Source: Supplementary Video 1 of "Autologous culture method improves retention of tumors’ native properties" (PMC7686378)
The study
The authors grow patients' own tumour samples in a 3D scaffold of Matrigel mixed with the same patient's serum or body fluid, with that serum or fluid also used in the medium (autologous culture, "ACM"). They compare this with 3D cultures made with fetal bovine serum.

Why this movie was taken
It records a solid-tumour culture over time under the autologous condition. A human gastric adenocarcinoma was cut into pieces (0.5 mm or less), placed on and covered with the scaffold in a well of a 24-well plate, and fed with patient serum diluted 1:1 in RPMI-1640. Single panel, greyscale transmitted light on a Motic AE2000 microscope; no stain or fluorescent marker is mentioned. Recording began on day 10 of culture, one picture every 10 min for 48 h, according to the legend; the file has many repeated frames. No clock or scale bar is visible in the frames supplied. The large black mass is presumably the implanted tissue, though it is not labelled.

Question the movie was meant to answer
What do the cells in and around an implanted tumour piece do over two days in this culture, and how are they arranged?

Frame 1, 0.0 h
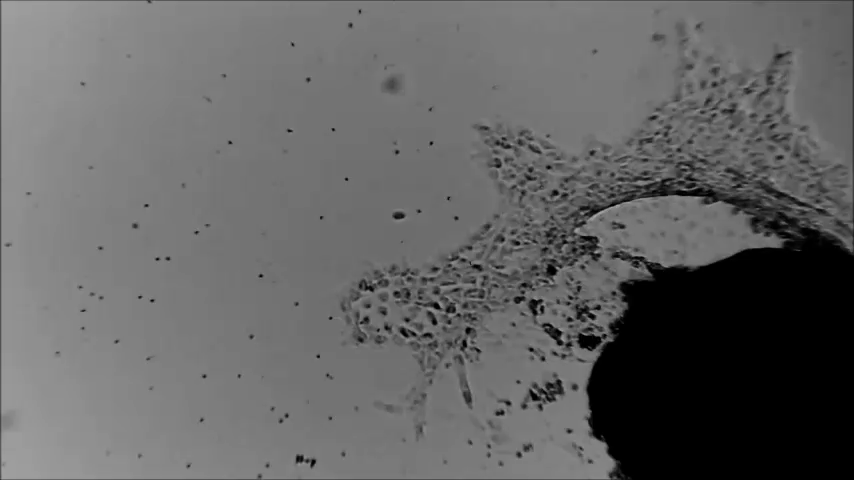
The system is a fragment of human gastric adenocarcinoma kept alive with its own patient's serum in Matrigel. Such tissue carries malignant epithelial cells together with fibroblasts, immune cells and vessel remnants. In explant cultures generally, cells at the cut edge attach to matrix, loosen from the tissue and crawl outward: epithelial cells tend to move as cohesive sheets held by cadherin junctions, fibroblasts as separate spindles. Serum growth factors and matrix adhesion through integrins support both movement and division. The movie asks what these cells do over two days and how they arrange themselves.

By day 10 the explant, too thick to pass light, has already produced a broad outgrowth. Its cells are mostly polygonal and packed side by side, which suggests an epithelial, probably tumour, sheet, though nothing here marks cell type. The sheet's free edge is drawn into several pointed lobes, as in collective migration led from the front, and a few elongated cells or strands extend from its lower side. Next to the explant, cells are compacted into a curved band around a nearly cell-free gap, perhaps stretched by tension or where matrix has pulled away or been digested. Dark, rounded clumps nearby are probably shed or dying cells, and scattered specks farther out could be loose blood cells or debris. Movement cannot be judged yet.

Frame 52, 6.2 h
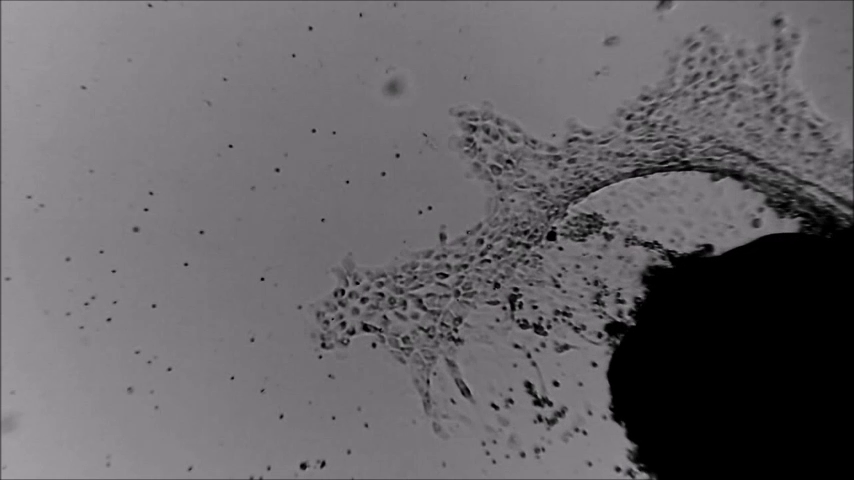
The outgrowth migrates as a connected epithelial-like sheet, advancing steadily while its cells keep their neighbours. Its free lobes move outward past background specks that stay put, so the advance is real. The blunt lobe gains about one or two cell diameters, and one of the farther lobes loses its fine point and rounds up, as expected if protrusions at the leading edge are repeatedly remade.

The explant shifts the opposite way from the blunt lobe. The tissue between them thins, the dark clumps spread into separate bodies, and the gap widens modestly. Tension in the sheet or yielding matrix could explain this; unequal pulling by cells out of view may move the explant.

A dark, isolated cell outside the sheet travels toward it and is touching its edge by 6.2 h; it may be an immune cell or a stray tumour cell. The "nearly cell-free" gap actually holds faint, spaced ovals, perhaps flattened cells at another depth. No division is clearly resolved, so growth and migration cannot be separated.

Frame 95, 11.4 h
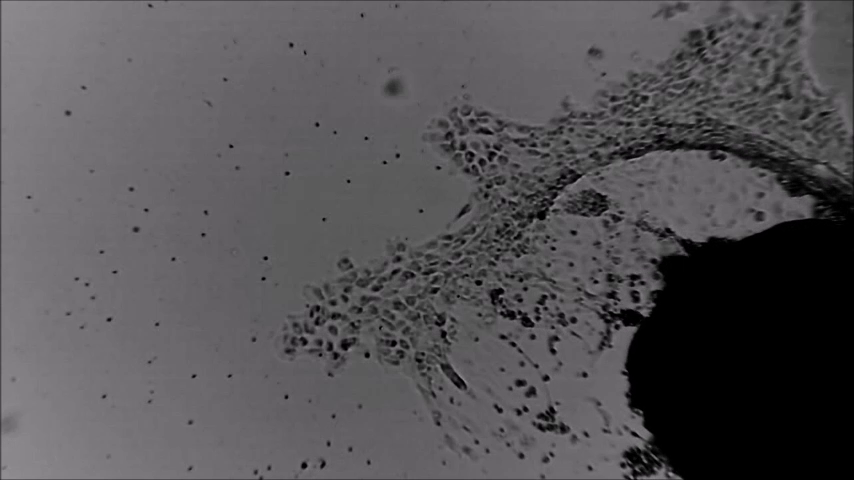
The outgrowth keeps migrating as a cohesive sheet, pulled apart between fronts that head different ways. The blunt lobe gains roughly two to three more cell diameters, its neighbour somewhat less, and the far lobes leave the field as the notch between them fills. Tip cells look rounder and less tightly packed than those behind, but none clearly escapes, so cell-cell adhesion probably still holds.

The explant and the arched band move together toward the far lobes while background specks stay put. This supports real tissue traction, probably from the far outgrowth, over matrix drift. A clear space opens at the explant's near side, bridged by dark clumps that seem to act as tethers.

The lone cell's contact at 6.2 h was temporary: it elongates away from the edge, turns, then settles lengthwise in the notch between the two nearer lobes. Such independent crawling suits a fibroblast or macrophage, though a tumour cell remains possible. No division is resolved.

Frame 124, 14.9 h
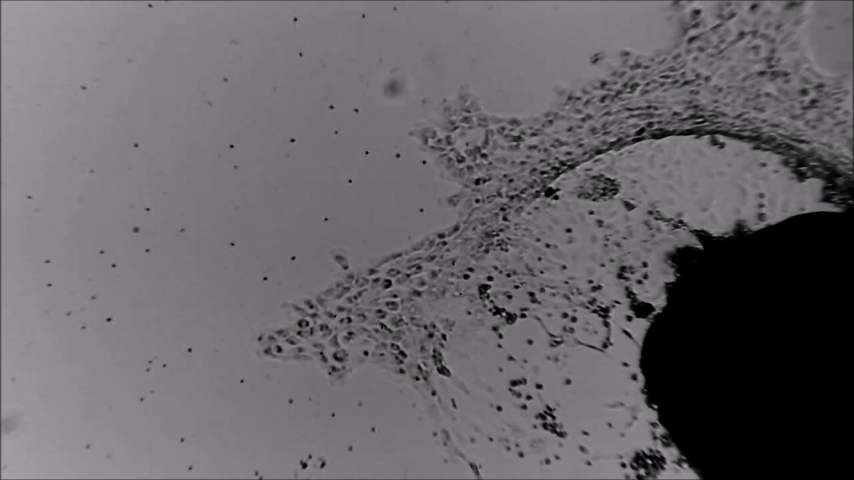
The outgrowth continues its collective migration while its connection to the explant is stretched and thinned. The blunt lobe gains one to two cell diameters and narrows to a point. Behind it, the sheet's border is straighter and lined by elongated cells, as expected if the concave edge is under tension, perhaps from an actomyosin cable. The neighbouring lobe does the opposite: a pale opening appears inside its compact cluster, with small protrusions at its rim.

The lone cell that lay in the notch joins the sheet: it rounds up against the notch wall at about 12.7 h, then pales and spreads, and by 14.9 h it sits there as a short bulge with a thin fan facing outward. Staying attached suits a stray epithelial tumour cell somewhat better than a passing immune cell, though nothing here marks its type.

The explant keeps moving away from the blunt lobe, so the clear space beside it widens. Dark clumps there are drawn into thin chains, and slender spindle cells, perhaps fibroblasts, become visible crossing it. This favours stretching by tissue traction, though yielding matrix may contribute.

One cell now bulges from the blunt lobe's flank on a narrow stalk, without clear detachment. Some background specks have shifted while others stay, so a few may be motile or loose cells; the fixed ones remain valid landmarks.

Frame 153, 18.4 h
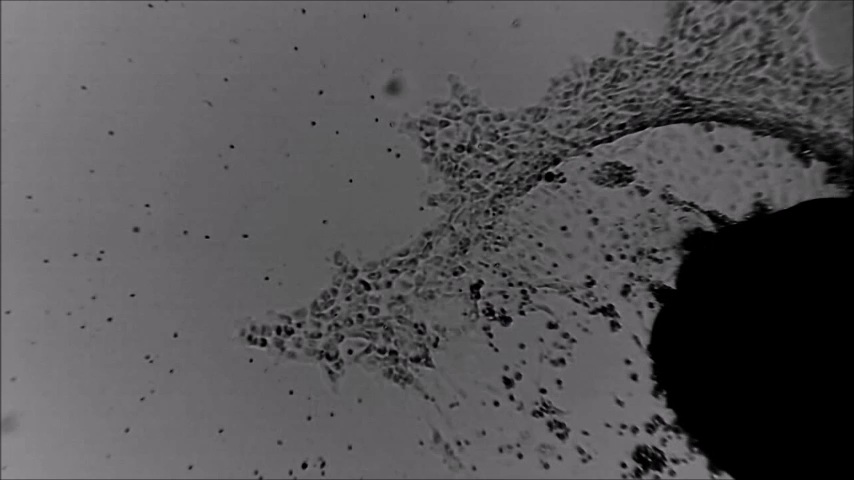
The outgrowth keeps advancing as a cohesive sheet, but its two nearer fronts now organise differently. The blunt lobe barely moves for the first hour, then gains one to two cell diameters, led by a narrow file of dark, rounded cells that stay in contact. In the neighbouring lobe the pale opening becomes crossed and partly covered by faint, thin cells, while cells around it pack side by side; it is smaller but not yet closed at 18.4 h. The loosening has therefore not led to dispersal, and suggests that adhesions are being rearranged as cells spread into the space. The former lone cell stays on the notch wall with a thin fan facing outward.

The cell that bulged on a stalk never detaches; the sheet broadens beneath it. The edge there is now bumpier, which weakens my earlier idea of a taut actomyosin cable.

The explant and arched band still shift together toward the far lobes. A large dark clump beside the explant follows it and merges with its margin, while thin strands crossing the clear space shorten or fade, probably by releasing and retracting, though changing focus may contribute. No division is clearly resolved.

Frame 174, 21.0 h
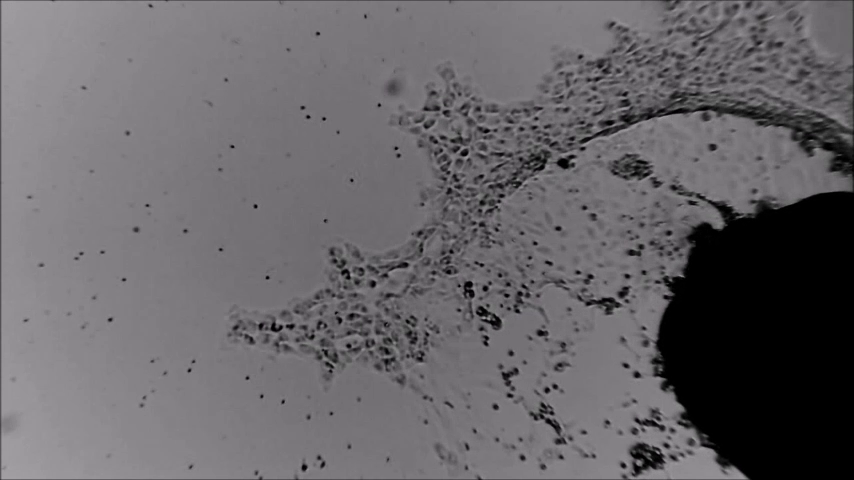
The outgrowth is still migrating collectively and pulling in diverging directions. The blunt lobe gains rather less than one cell diameter and keeps its narrow tip. Its dark cells look paler at 21.0 h, but the illumination is brighter there; in equally lit pictures, the lower tip cells do become thinner by about 20 h while the file behind them stays dark, so at most a few cells are spreading on the matrix. The neighbouring lobe's front splits into two short, blunt projections, each led by cells still attached behind, so more than one group may be leading; the pale patch inside this lobe persists.

Between the lobes, the former stalked bulge has become a knob of several cells. The bay beside it is smoother, and the tissue joining the lobes looks thinner, with elongated cells. My tension idea therefore regains some support, though an actomyosin cable remains a guess.

The explant, arched band and nearby clumps again shift by nearly one cell diameter toward the far lobes, consistent with traction. In the clear space, slender cells lengthen, branch and shorten within about half an hour. They are probably living fibroblasts or macrophages probing, so my earlier reading of the strands mainly as tethers letting go was too simple. No division is resolved.

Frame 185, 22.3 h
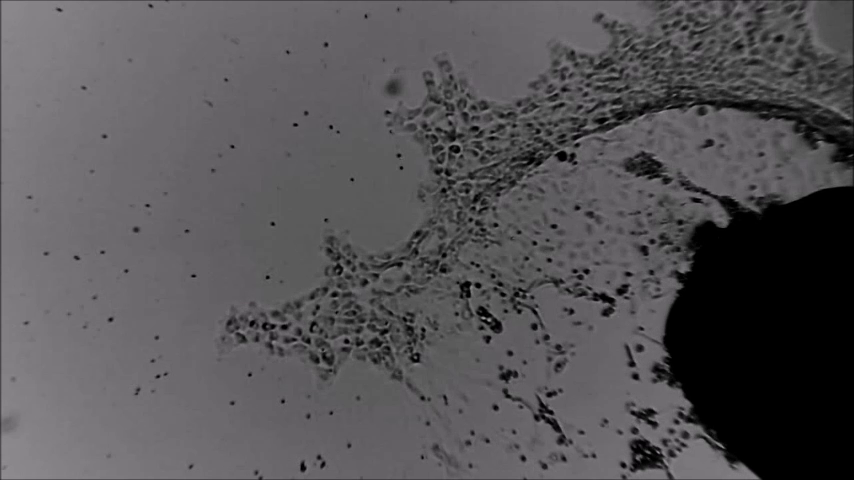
The outgrowth keeps migrating collectively, but it now extends narrow fingers more than it advances as a broad front. The blunt lobe gains less than one cell diameter, and its tip broadens behind a thin, pale fringe that is probably flat lamellipodia. The neighbouring lobe pushes out two slim, parallel projections beside its older corner, and the knob between the lobes draws up into a short file of cells. All stay attached, as expected if leader cells pull followers through intact junctions. The pale opening inside the neighbouring lobe finally closes by 22.3 h, so its loosening was temporary remodelling. Beside it one cell has swollen into a dark sphere with a bright rim, as epithelial cells do when they round up for mitosis (PMC4696517); it has not divided yet.

Cells between these lobes and along the arched band look more elongated and aligned with the band, consistent with stretching. The explant moves about half a cell diameter further from the blunt lobe, and the clump tied to it is drawn out along the same direction.

In the clear space, a slender cell contracts into a dense rod within half an hour, then lengthens, while a thin process reaching the explant persists. This fits living, shape-changing stromal or immune cells.

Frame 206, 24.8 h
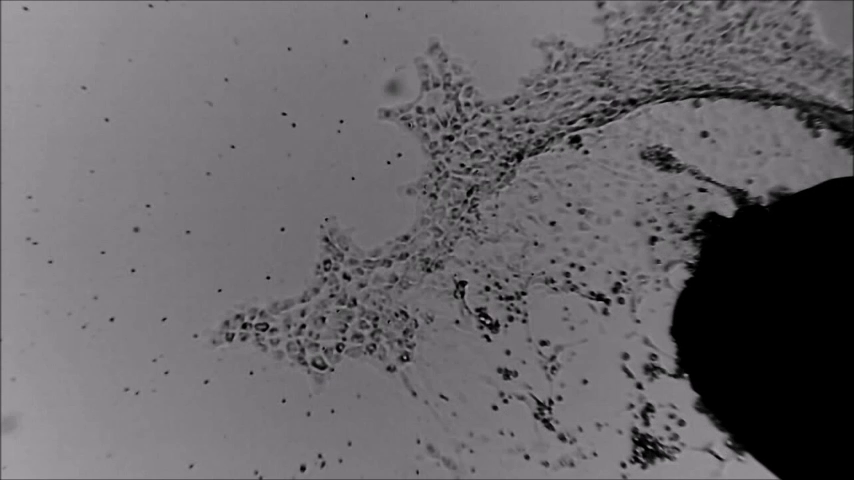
The outgrowth keeps migrating as a joined sheet while some of its cells divide or prepare to. In the neighbouring lobe, the cell that had rounded by 22.3 h becomes a two-lobed body at 23.6 h, which is probably division although the pair stays pressed together. In the blunt lobe a cell swells into a sphere from about 23.6 h and has stretched into an oblong at 24.8 h, the shape expected as a mitotic cell elongates. The lobe itself gains almost one cell diameter and tapers again, so last interval's broadened tip was temporary.

The slim projections of the neighbouring lobe lengthen by about one cell diameter while their bases widen and fill with attached cells, as expected if followers move in behind leaders; division can add to them.

The explant continues to move gradually toward the far lobes, by about one cell diameter, and the upper clump moves with it. Beside its near face, a group of dark bodies is drawn into a thin link that still reaches the tissue, which supports stretching of an adhesive connection. The neighbouring rod-shaped cell shortens, whereas the slender process persists at a changed angle, so these cells are probably both adjusting their own shape and being pulled.

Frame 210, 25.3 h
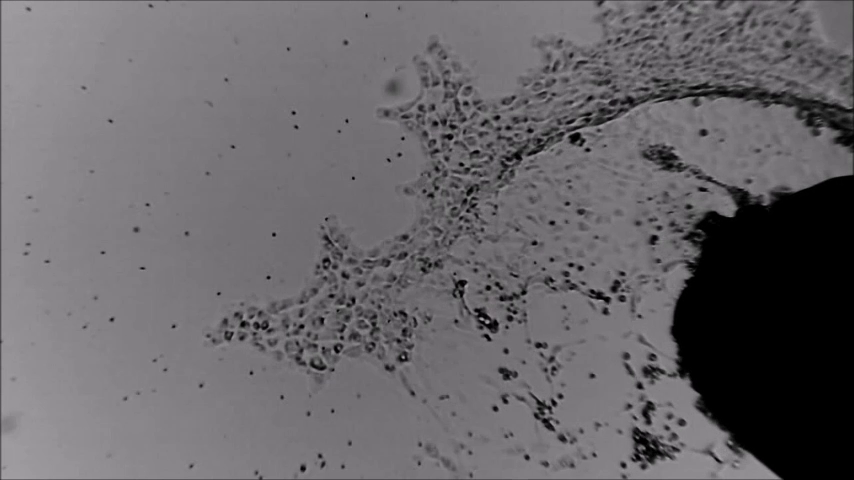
The sheet completes a division here: the oblong cell behind the blunt lobe's tip, rounded for about an hour until 24.5 h, has become two cells lying side by side with a bright cleft between them at 25.3 h. Both stay inside the sheet, so proliferation can feed this advancing lobe without any cell leaving it. Rounding, stretching and cleaving in this order is hard to explain by focus or by two cells sliding past each other.

The outgrowth otherwise holds nearly steady, as expected for a sheet that gains only about one cell diameter in a few hours. The blunt lobe's tip barely creeps forward, and the neighbouring lobe's slim projections neither lengthen nor pull back, so the fingers are stable on this timescale.

The drawn-out clump still reaches the explant through its thin link, and the slender process lower on the explant's face also persists. Adhesion therefore withstands whatever tension is present, without visible slipping or breakage.

Ahead of the sheet, several small dark bodies move up to about a cell diameter in different directions while the others stay fixed. This argues against bulk drift and modestly supports my earlier suggestion that some are motile, perhaps immune cells, although loose bodies could also be jostled passively.

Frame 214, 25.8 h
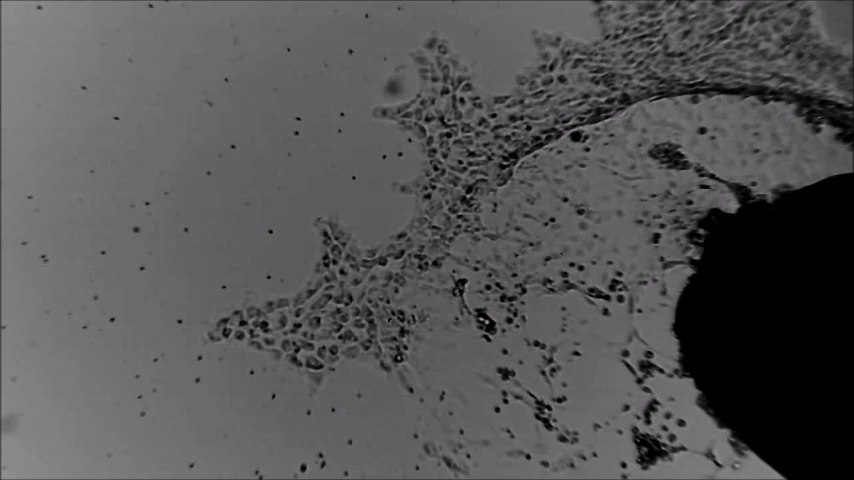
The slender cells around the explant are reshaping faster than the outgrowth moves. Beside the explant's near face, a faint, curved cell now looks straighter, with a branch pointing along the tissue surface. Below it, the persistent process becomes thinner and appears forked toward a neighbouring spindle, while a short cell beside the adjacent clump lengthens. Such quick extension and branching suits fibroblasts or macrophages probing through actin-based protrusions, but dimmer illumination raises the contrast here and may have revealed some of these processes.

The explant barely moves and its links hold, so adhesion still bears any tension. The upper clump moves toward it by less than a cell diameter and looks more compact.

The fronts are nearly stationary, apart from the small file between the lobes, whose tip leans slightly outward. Cells of the blunt lobe look darker and more angular without a matching change in its outline, which the lighting can explain, so it is no sign of tighter packing. Of the two cells that had just separated there, one stays dark and compact while the other is paler, perhaps already flattening back into the sheet. No further division is resolved.

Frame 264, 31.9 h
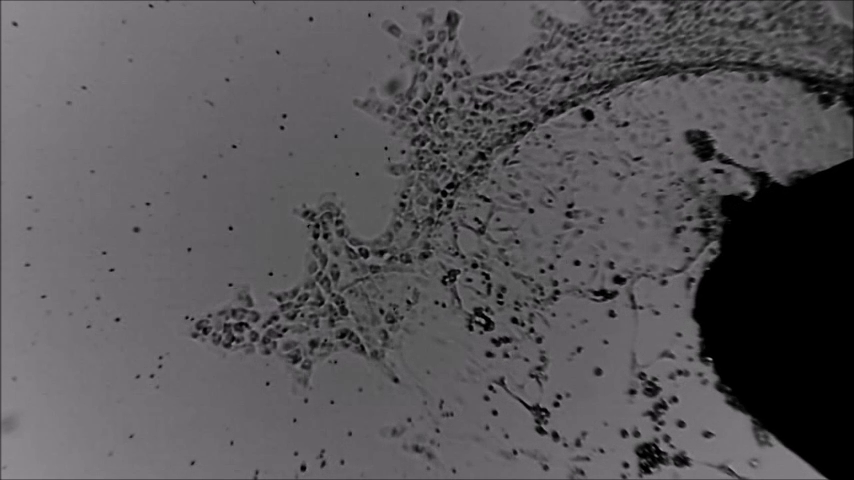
The outgrowth keeps migrating outward, but the blunt lobe is now advancing at the expense of its own rear and flank. Its tip gains about two cell diameters at a steady pace. Behind it, cells spread apart and the packed interior opens into a pale area with a curved border, leaving a thinner strip of cells as its connection to the rest of the outgrowth. Along the flank facing the bay, a slit opens beneath the marginal row of cells from about 28.8 h; that row thins and parts by about 31.0 h, leaving a notch with a flattened cell on one side. This is how an edge under tension fails, although the cells beneath stay joined. The file between the lobes thickens as the bay deepens, and the neighbouring lobe sends out blunt fingers, one only tenuously joined. At another fingertip, a cell becomes a dark sphere from 30.5 h and is still rounded at 31.9 h, probably for mitosis.

The explant and arched band move about two cell diameters further from the blunt lobe, consistent with traction. At the explant's near face, a diagonal strand bridges to the tissue by 28.8 h and persists, whereas the lower process loses its contact between 29.7 and 30.2 h and contracts into a short spindle by 31.9 h. The adhesions that held earlier are therefore replaceable.

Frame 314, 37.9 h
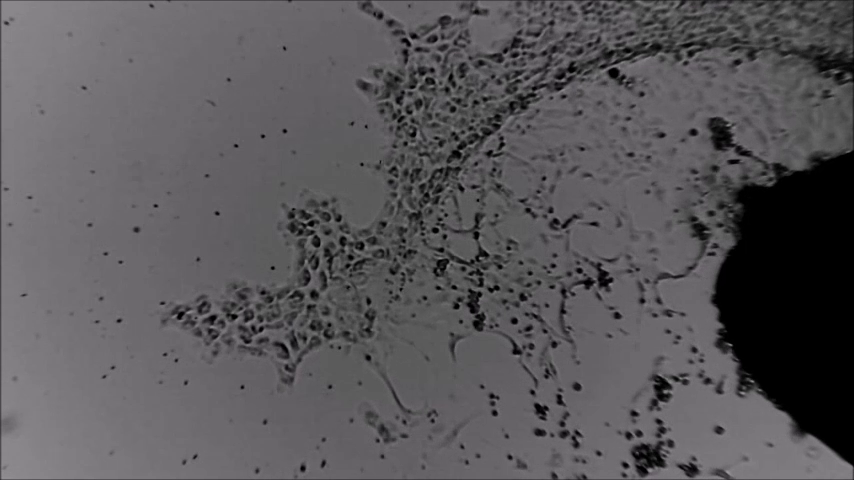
The thin layer between the outgrowth and the explant is opening into a network of stretched cells. Rounded clear spaces appear and enlarge, most obviously from 34.9 h, bordered by slender, curved cells. This resembles a flat cell layer under tension that retracts where its adhesion fails. The faint ovals I once guessed were flattened cells probably belonged to it, although focus may sharpen the strands and matrix digestion could contribute.

Beside the explant, the long process running down to the dark clump thins and is lost by 34.9 h, while the strand reaching the tissue thickens, then curves but holds. Load may thus have shifted onto fewer links. The explant recedes by another one to two cell diameters, and the arched band follows a similar course.

The blunt lobe gains about two cell diameters while staying broad and packed, so its rear is not simply being depleted, as I suggested. The file between the lobes swells into a rounded cluster, and the neighbouring lobe's projections lengthen around a rounded bay. The spherical fingertip cell breaks up at 32.4 h into smaller, flatter bodies that look like separate cells by 33.2 h, so it probably divided. At the free edge nearby another cell rounds up abruptly at 36.7 h and stays spherical to 37.9 h. Both recruitment and division could supply the fronts.

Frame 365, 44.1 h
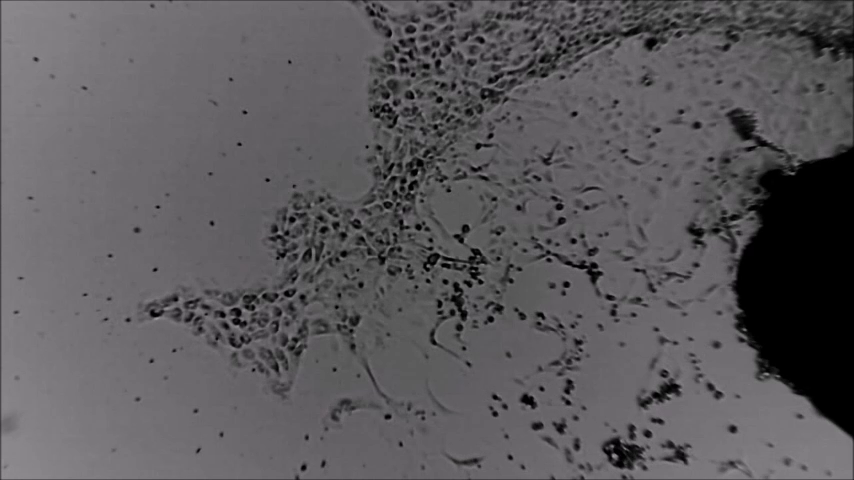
The thin layer between outgrowth and explant keeps failing under tension, yet its cells keep rebuilding links. The strand that held at 37.9 h loses its connection beside the explant by about 40 h and shortens into a branched cell. By 43.2 h slender, faint cells again extend toward the tissue, so adhesion there turns over within hours. Elsewhere, an arched cell bordering a clear space loses one end and recoils into a short hook at about 40 h, then sends out a thin process again, and the space behind the neck joining the lobes enlarges and rounds as that neck narrows.

The explant recedes by about two cell diameters, and the blunt lobe advances about as far. Its rear now has straight-sided, stretched margins, which restores some support for thinning behind the advancing front, though the lobe stays attached.

The sheet also gains cells. In the neighbouring lobe, the rounded edge cell pinches into two at 38.4 h, and the pair is separate at 38.9 h and flattened by 39.8 h. In the blunt lobe a haloed sphere at 43.2 h becomes notched at 43.6 h and is two bodies by 44.1 h. Meanwhile the neighbouring lobe's rounded bay fills and the side projections merge into a smoother, densely packed edge. Its fingers were therefore temporary, probably absorbed as flanking cells advanced and divided.

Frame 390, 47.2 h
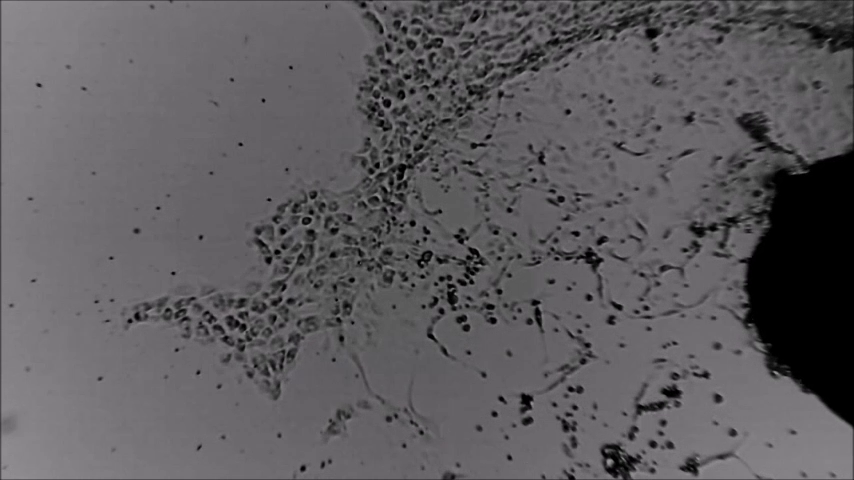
The outgrowth keeps migrating as a cohesive sheet while slender cells rebuild a link to the receding explant. The faint segments seen beside the tissue at 44.1 h are replaced, mainly between 45.3 and 46.7 h, by one long, smooth, curved strand ending in a faint fan near the explant. Cell elongation, end-to-end joining or both could produce it. Farther from the tissue, dark spindles lengthen, a branched cell shows a long process and the hooked cell stretches its thin process further, as expected of crawling stromal cells, though focus may sharpen them.

The explant recedes by less than one cell diameter, and the blunt lobe gains about one. The rounded cluster beside it also moves outward, and the bay behind it becomes shallower as cells fill in, so this front is probably supplied from the sheet. An arched cell beside the clear space behind the neck comes free at one end and shortens toward the outgrowth, consistent with recoil. The pair that formed by division in the blunt lobe at 44.1 h remains two compact cells within the packed front.

Over two days, this tumour piece has kept a packed, epithelial-like front and a looser, continually remodelled network behind it. A handful of divisions in the front show that growth contributes, but they look too few to account for its whole advance.

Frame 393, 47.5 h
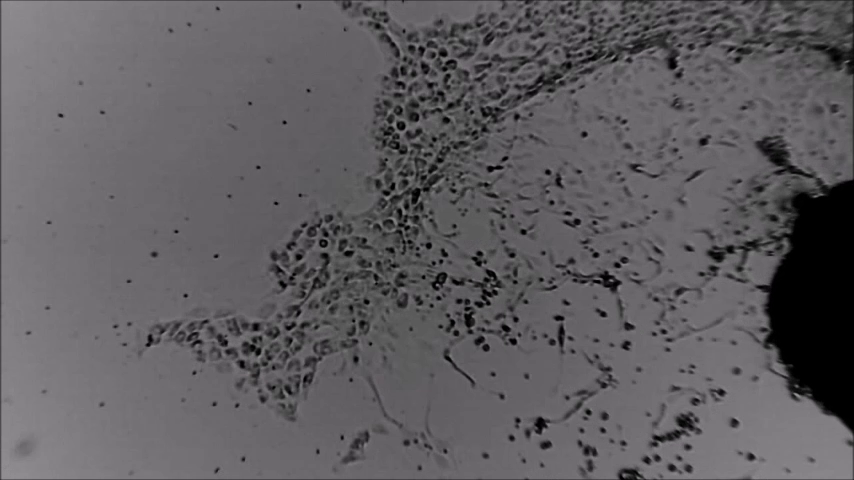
The outgrowth and explant hold their arrangement over this short interval, while the slender cells between them keep remodelling. The whole field shifts by well over a cell diameter, a movement of the culture and not of its cells. Once that is subtracted using the fixed specks, the nearer fronts have advanced by about one-sixth of a cell diameter and the explant has receded by slightly more, so the sheet and tissue still separate at about their usual slow pace.

The long curved strand facing the explant becomes paler and loses one to two cell diameters from its end away from the tissue, while its faint fan near the explant remains. A spindle beside that lost end rounds into a compact body. Farther out, the hooked cell's long process breaks from its beaded end and pulls back into a shorter, darker cell. Detachment and actomyosin-driven retraction would explain all three, though slight defocus could hide a thin process. The link I described at 47.2 h is therefore probably provisional. The short process anchored on the explant persists, so adhesion there still holds.

The shift also reveals a narrow strip of cells running toward the far outgrowth around a clear opening, as expected where a cohesive sheet is stretched or is bridging. No new division is resolved.

